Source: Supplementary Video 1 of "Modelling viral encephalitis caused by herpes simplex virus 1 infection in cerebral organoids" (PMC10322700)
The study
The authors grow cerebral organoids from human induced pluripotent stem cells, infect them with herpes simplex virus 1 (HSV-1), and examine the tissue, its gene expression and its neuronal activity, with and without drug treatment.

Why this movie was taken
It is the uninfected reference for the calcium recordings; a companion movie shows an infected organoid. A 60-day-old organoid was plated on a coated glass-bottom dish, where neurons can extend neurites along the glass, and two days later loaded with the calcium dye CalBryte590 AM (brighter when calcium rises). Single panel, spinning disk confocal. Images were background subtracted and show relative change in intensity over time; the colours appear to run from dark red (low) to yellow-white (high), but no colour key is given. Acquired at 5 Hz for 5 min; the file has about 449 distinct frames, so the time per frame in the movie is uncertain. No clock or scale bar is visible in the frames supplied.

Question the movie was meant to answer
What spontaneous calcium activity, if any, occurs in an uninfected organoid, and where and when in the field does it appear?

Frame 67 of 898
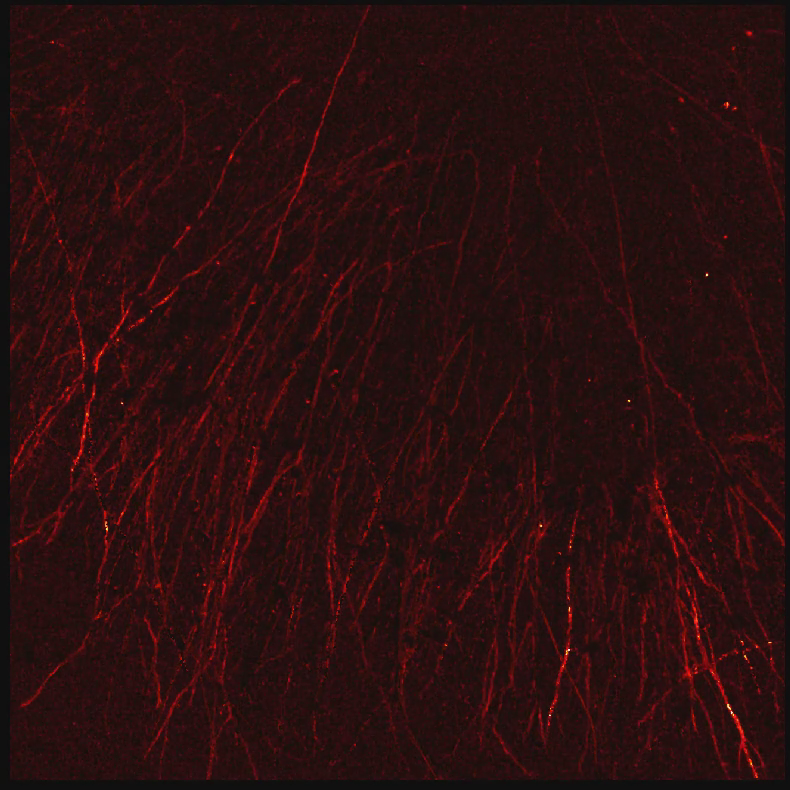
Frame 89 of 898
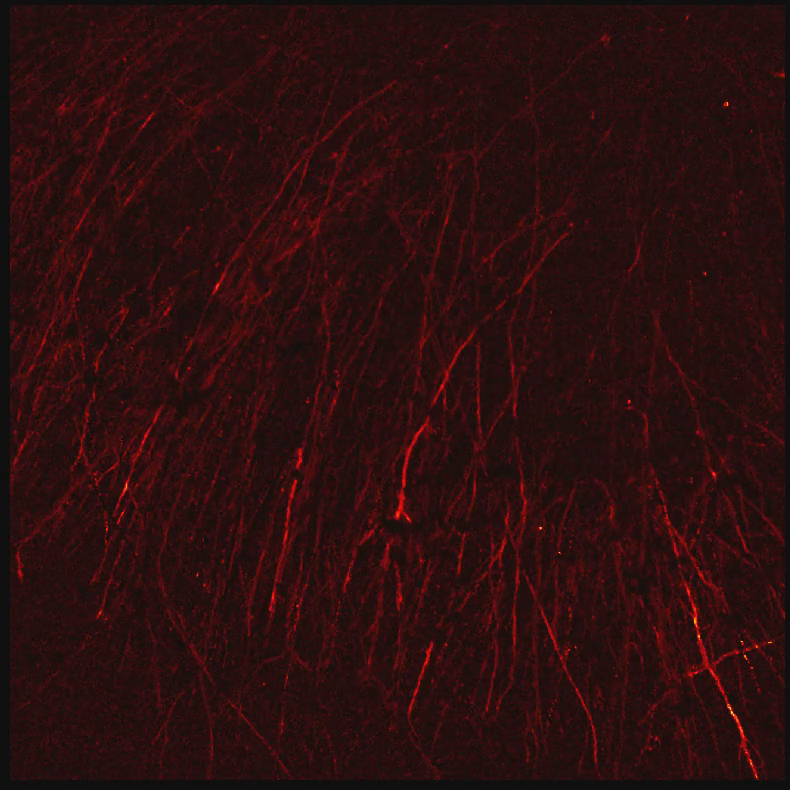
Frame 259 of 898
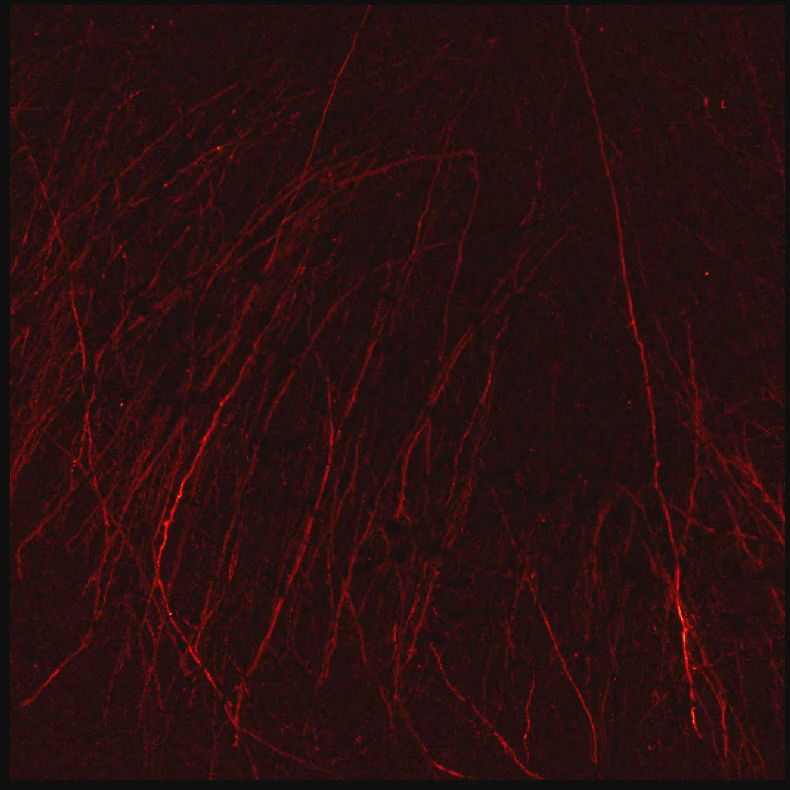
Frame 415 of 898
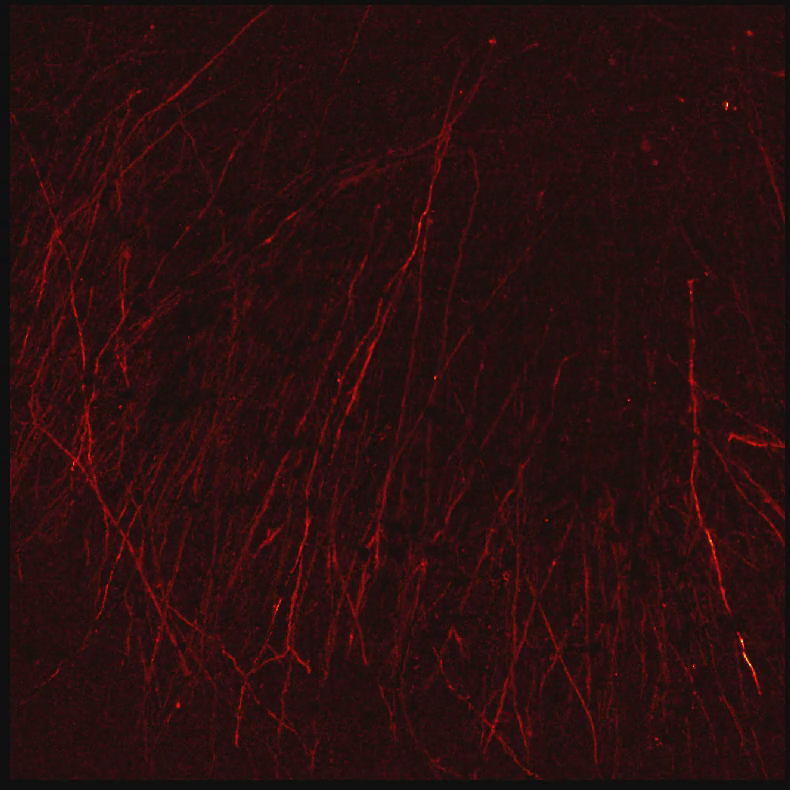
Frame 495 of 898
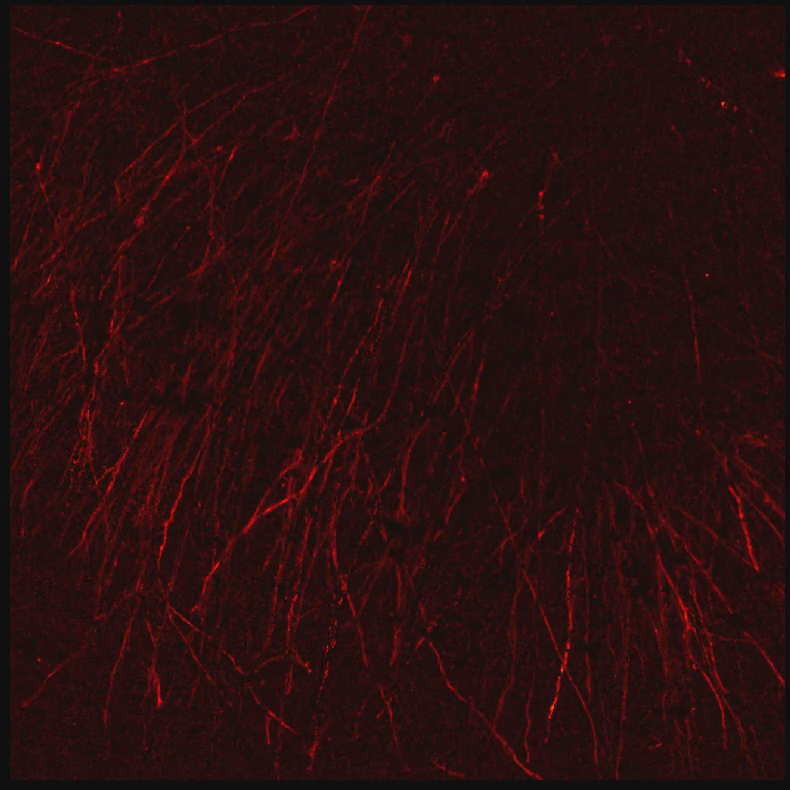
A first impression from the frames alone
Bursts seem to begin with left and central neurites and to linger on the right. The notes treat late-active neurites one by one, but most of them lie on the same side. As bursts fall or just after, right or lower-right processes are prominent at frames 67 and 77, 257 and 259, 410 and 415, 692, 794 and 897. Partial events and early build-ups are weighted to the left and centre at frames 129, 205, 282, 436, 513 and 713. This could be a slow spatial order in the network, or a right-hand population with weaker shutdown or slower calcium clearance. It is a different question from onset speed, which shows no travelling front. Counterexamples exist: left segments stay lit at 180 and 589, and a right-edge process is already intense at 461 and 641, during build-ups.

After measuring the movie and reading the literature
No left-to-right order in organoid calcium bursts
In one uninfected brain organoid nearly all nerve fibres glow together in ten calcium bursts with no reliable left-to-right order; lower-right fibres fade up to about one movie frame later than the upper ones, but no later than lower-left fibres.

The proposed left-to-right order does not hold. Across ten bursts in one uninfected organoid, the right third reached half-fall later than the left in eight, by a median 0.22 kept frame (p=0.11), and onset and peak did not differ significantly. The same measurement recovered an imposed two-frame shift. If anything the centre leads both flanks.

The first reader's impression from still frames is nonetheless reproducible. The right third supplies 17% of the brightest pixels during rises and 29% during falls, higher in falls in eight of ten bursts. It also supplies 27% before bursts, when the field is dim, so part of the impression is the dense left bundles dropping out of view.

What survives is smaller. Lower-right fibres reach half-fall later than upper-left fibres in ten of ten bursts, by about one kept frame, and later than all other fibres in nine of ten, by 0.78, with no significant delay in rise or peak. But they are no later than lower-left (six of ten) or lower-centre fibres (six of ten) by that measure. Segment-level analysis does favour lower right over the rest of the lower field in nine of ten, so the two measures disagree. At matched burst level, the upper centre is early in all ten bursts and both lower corners are late in all ten, the lower right more so. A spatial-shift null gives p=0.079, so chance clustering of individually biased fibres is not excluded. Individual fibre bias does repeat between odd and even bursts (rho 0.47, 408 segments).

The cause is untested. Lower-right fibres show more new calcium rises in the fall in eight of ten bursts and fewer in the rise, suggesting some continue firing, but a strict threshold weakens this (p=0.08). Segments with no detected rise in the fall are late too, in ten of ten bursts, so slower clearance or missed spikes must contribute. Single-transient decay did not differ, but only 25 lower-right segments could be measured. Highly correlated segments show almost no lag; many are probably different axons, so spread along fibres is disfavoured, not excluded.

The infected movie lacks shared bursts, so repetition cannot be tested. The paper reports and plots coordinated activity in Fig. 2c without positions or burst-end timing; Extended Data Fig. 2, Methods and supplements add none. Repeatable participation order in bursting cultures is known (PMC5567348). This is a minor instance in a single field, of low interest.

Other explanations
1. Slower calcium clearance or dye decay in late fibres, about 20% alone, plausible contributor. For: lateness is on falls, not rises, and in event-free falls. Against: single-transient half-decay 3.46 versus 3.02 frames, p=0.28, with only 25 measurable lower-right segments (low power); no x or y trend in decay.

2. Top-to-bottom spread along fibres, about 5%. For: lag rises with y (rho 0.57 tiles; 0.23 segments; neighbouring units not independent); both lower corners are late. Against: highly correlated segment pairs show median lag 0.06 frame. The fall-rise difference between them is small (0.06) though nominally significant (p=3e-5, 56% later below). 1,632 pairs passed, so many are probably not one axon and this test is weak.

3. Left-first, right-last order as proposed, about 3%. Against: no significant left-right difference at onset, peak or half-fall; the centre leads (right minus centre +0.78, 8/10, p=0.01; centre minus left -0.39, later in 2/10, p=0.03).

4. Display, density or chance spatial clustering, about 7% as the full account. For: right-hand share is also high when dim before bursts; spatial null p=0.079; lateness weakly related to low density (rho -0.14). Against: level-matched traces and adjustment for amplitude and density keep the effect (t=5.5, naive).

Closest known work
Nearest: PMC5567348 (opened in passages), rat cortical cultures with stable leader sites and reproducible rank orders in spontaneous bursts. Same: repeatable participation order across bursts. Differs: electrodes and burst onset rather than neurite calcium and burst end. What is left as new is only a small, single-field example at burst ending in organoid neurites.

PMC3704672 (opened): major burst leaders and direction-specific propagation, rat cultures; onset only.

PMC11006899 (opened in passages): axon-linked organoids with 100-200 ms burst delays and alternating initiator; onset between two organoids.

PMC9338020 (opened in passages): organoid slices, burst spikes, sender and receiver units; no neurite calcium or burst end in passages read.

PMC6739638 (opened in passages): synchronised calcium bursts in dissociated organoid networks; no offset order in passages read.

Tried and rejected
Left-right gradient: not significant at onset, peak or half-fall; x trend rho 0.08 tiles, -0.03 lag and 0.09 fall-rise in segments. Lower right as uniquely late: rejected against lower left, 6/10, and lower centre, 6/10, on regional means, although segment medians gave lower right above lower left and centre in 9/10 (p=0.02); the two measures disagree. Decay difference: not significant, low power. Spread along fibres: near-zero lag, weak test. Amplitude and density as the full cause: rejected. Spatial clustering by chance: not excluded, p=0.079. Two scripts stopped on errors and were rerun as 4 and 14; only output printed before the errors is used. Lower right was named in the finding but became the focus after left-right failed; many contrasts were tried without multiple-test correction.

